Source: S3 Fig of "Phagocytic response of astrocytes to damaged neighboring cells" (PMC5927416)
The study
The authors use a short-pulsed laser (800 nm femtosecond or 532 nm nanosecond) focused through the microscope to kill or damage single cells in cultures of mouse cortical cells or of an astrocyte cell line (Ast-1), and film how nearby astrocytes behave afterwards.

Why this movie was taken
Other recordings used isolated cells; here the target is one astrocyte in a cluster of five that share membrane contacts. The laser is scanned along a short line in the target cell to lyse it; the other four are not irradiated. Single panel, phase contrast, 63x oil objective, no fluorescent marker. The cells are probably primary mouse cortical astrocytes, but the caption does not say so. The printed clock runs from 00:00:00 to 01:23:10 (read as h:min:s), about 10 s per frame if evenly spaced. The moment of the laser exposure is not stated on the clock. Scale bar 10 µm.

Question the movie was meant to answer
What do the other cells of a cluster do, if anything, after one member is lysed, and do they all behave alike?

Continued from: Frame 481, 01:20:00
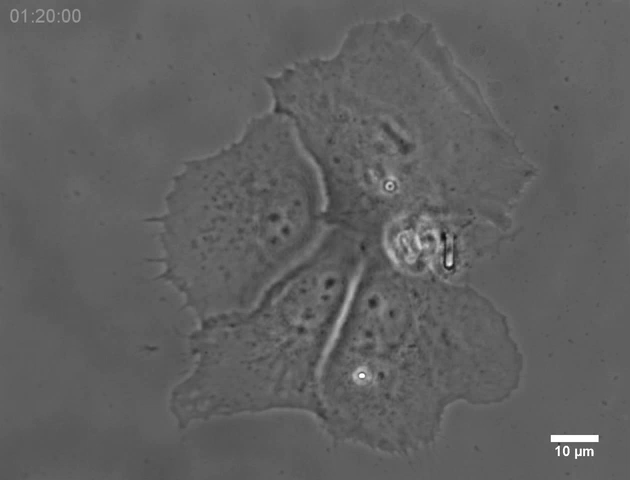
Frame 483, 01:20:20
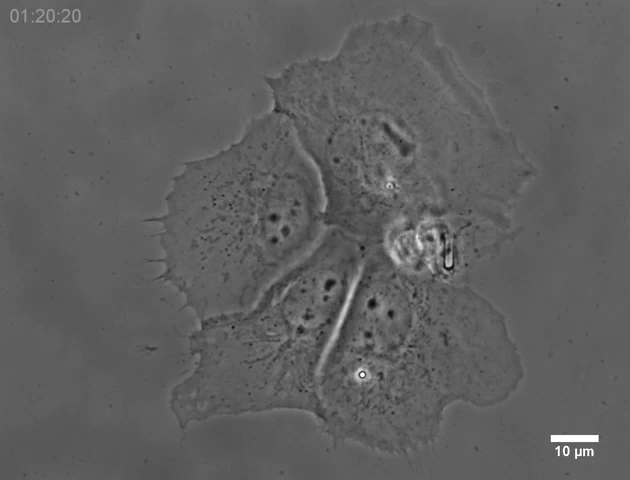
None of the four surviving astrocytes moves measurably in these 20 seconds. Their margins and shared borders hold position, including the top cell's straightened flank and the folded tip above the corpse, so its taut lamella neither releases nor resumes spreading. What changes is focus, which sharpens through all the living cells together. Smooth nuclear outlines, compact dark nucleoli and threadlike mitochondria reappear in the left and lower cells, and the top cell's nucleus becomes easier to outline. About 73 minutes after the lysis, the neighbours show none of the coarse organelle breakdown seen in the target, which supports defocus rather than injury as the reason these structures had faded.

The corpse's refractile contents now look like two folded, granular lobes against the scar, and remnant fibres beside it stay attached. Because their apparent outline changes with focus, the 1 µm shift away from the scar that I reported may have been partly optical. Nothing here shows engulfment or clearance.

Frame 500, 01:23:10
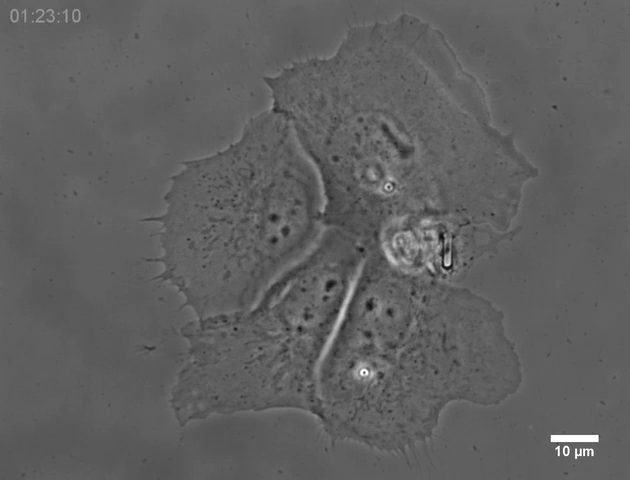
The top astrocyte resumes spreading beside the corpse, so the stop I reported at 01:20:00 was only a pause. The bright-edged fold above the corpse disappears at about 01:21:40, and the narrowed corner fills out by roughly 2-3 µm. The lifted sheet probably settled and re-adhered while Arp2/3-driven protrusion continued. Along its outer flank, a thin flap becomes distinct in front of the band while its straight edge turns scalloped, suggesting uneven adhesion or tension.

The lower-left cell extends a small lobe about 2 µm beside its border with the left cell. The left and lower-right cells stay nearly still.

The corpse's contents look rounder and more granular, but focus changes too and remnant fibres persist, so engulfment remains unproven. By the end, all four neighbours survive with intact nuclei. They did not behave alike: the top cell remodelled most, though one cluster cannot show whether debris, lost contact or spontaneous motility drove it.

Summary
Five contact-polarised astrocytes, probably primary cortical, kept quiet shared borders and moved mainly at their free edges until 00:07:20. The laser lysed the right cell between 00:07:20 and 00:07:30. By 00:07:40 its contents had coarsened beside a linear scar. Its lamella broke down by about 00:08:50, leaving branched fibres and a refractile corpse that persisted to the end. In the first minutes its border with the top cell bowed outward by about 1.5 µm and the junctional spot slid 2–3 µm away from it.

The top cell raised a transient fold at the wound within about 90 seconds, retracted its far margin from about 00:09:00–00:10:00, probably by actomyosin contraction, and from about 00:18:00 built bright vesicles behind a granular front along the corpse. From about 00:26:00 it spread again, probably by Arp2/3-driven growth, with its outer corner ending about 14 µm farther out. The lower-right cell grew a lobe reaching a similar distance, mostly by 00:52:20. The lower-left alternately advanced and withdrew lobes of 3–5 µm, and the left stayed quietest. The cluster's shared centre finished about 7 µm nearer the fixed scar. All four neighbours survived to 01:23:10.

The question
The movie answers the question partly. All four neighbours survived, kept their mutual borders and did not behave alike. The top and lower-right cells, the only two bordering the target, remodelled most and ended flanking the corpse (compare 00:07:40, 00:39:50, 00:52:20 and 01:23:10). The left and lower-left cells gained little ground, and their rear edges drew inward by roughly 3–5 µm. Only the top cell retracted strongly first and formed bright vesicles near the corpse (00:14:40–00:23:50). Ruffling and vesicles at the edge nearest the lysed cell are how phagocytosis onset is scored in similar cultures, where 72% of control astrocytes responded, after 9 min on average (PMC7686466), so the top cell's response at about ten minutes fits. Whether lysis caused the other movements is unclear: the baseline is only seven minutes, there is one cluster, and no unlysed control. Whole-corpse engulfment is unproven because phase contrast cannot separate wrapping from overlap.

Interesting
1. The junctional centre first moves away from the dead cell, within about two minutes, then reverses and moves toward it, mostly after 00:39:50, while the scar stays nearly fixed. The first step fits elastic recoil after the target's pull is lost, or swelling of the corpse; the second may be crawling neighbours dragging the cluster. I am confident of both shifts, not of their causes. Traction-force microscopy, with Rac or myosin inhibition, would test this.

2. Bright vesicles gather only in the top cell, near the corpse, then dwindle by 00:52:20. They could be macropinosomes or phagosomes that shrink as they mature, giving uptake without whole-corpse engulfment. Another recording of this study shows a responding astrocyte filling with far larger vesicles. Confidence is good for the vesicles and moderate for uptake. Fluid-phase dextran plus a pre-labelled target would distinguish these routes.

3. A broad dark patch in the top cell's nucleus, present before lysis, narrows into a bar about 8 µm long between roughly 00:28 and 00:36, and the bar persists to the end. It may be a nuclear fold sharpened by contraction and repolarisation, although an overlying organelle or focus could mimic it. Confidence is low on its identity. Lamin and DNA imaging in three dimensions, with and without blebbistatin, would test it.

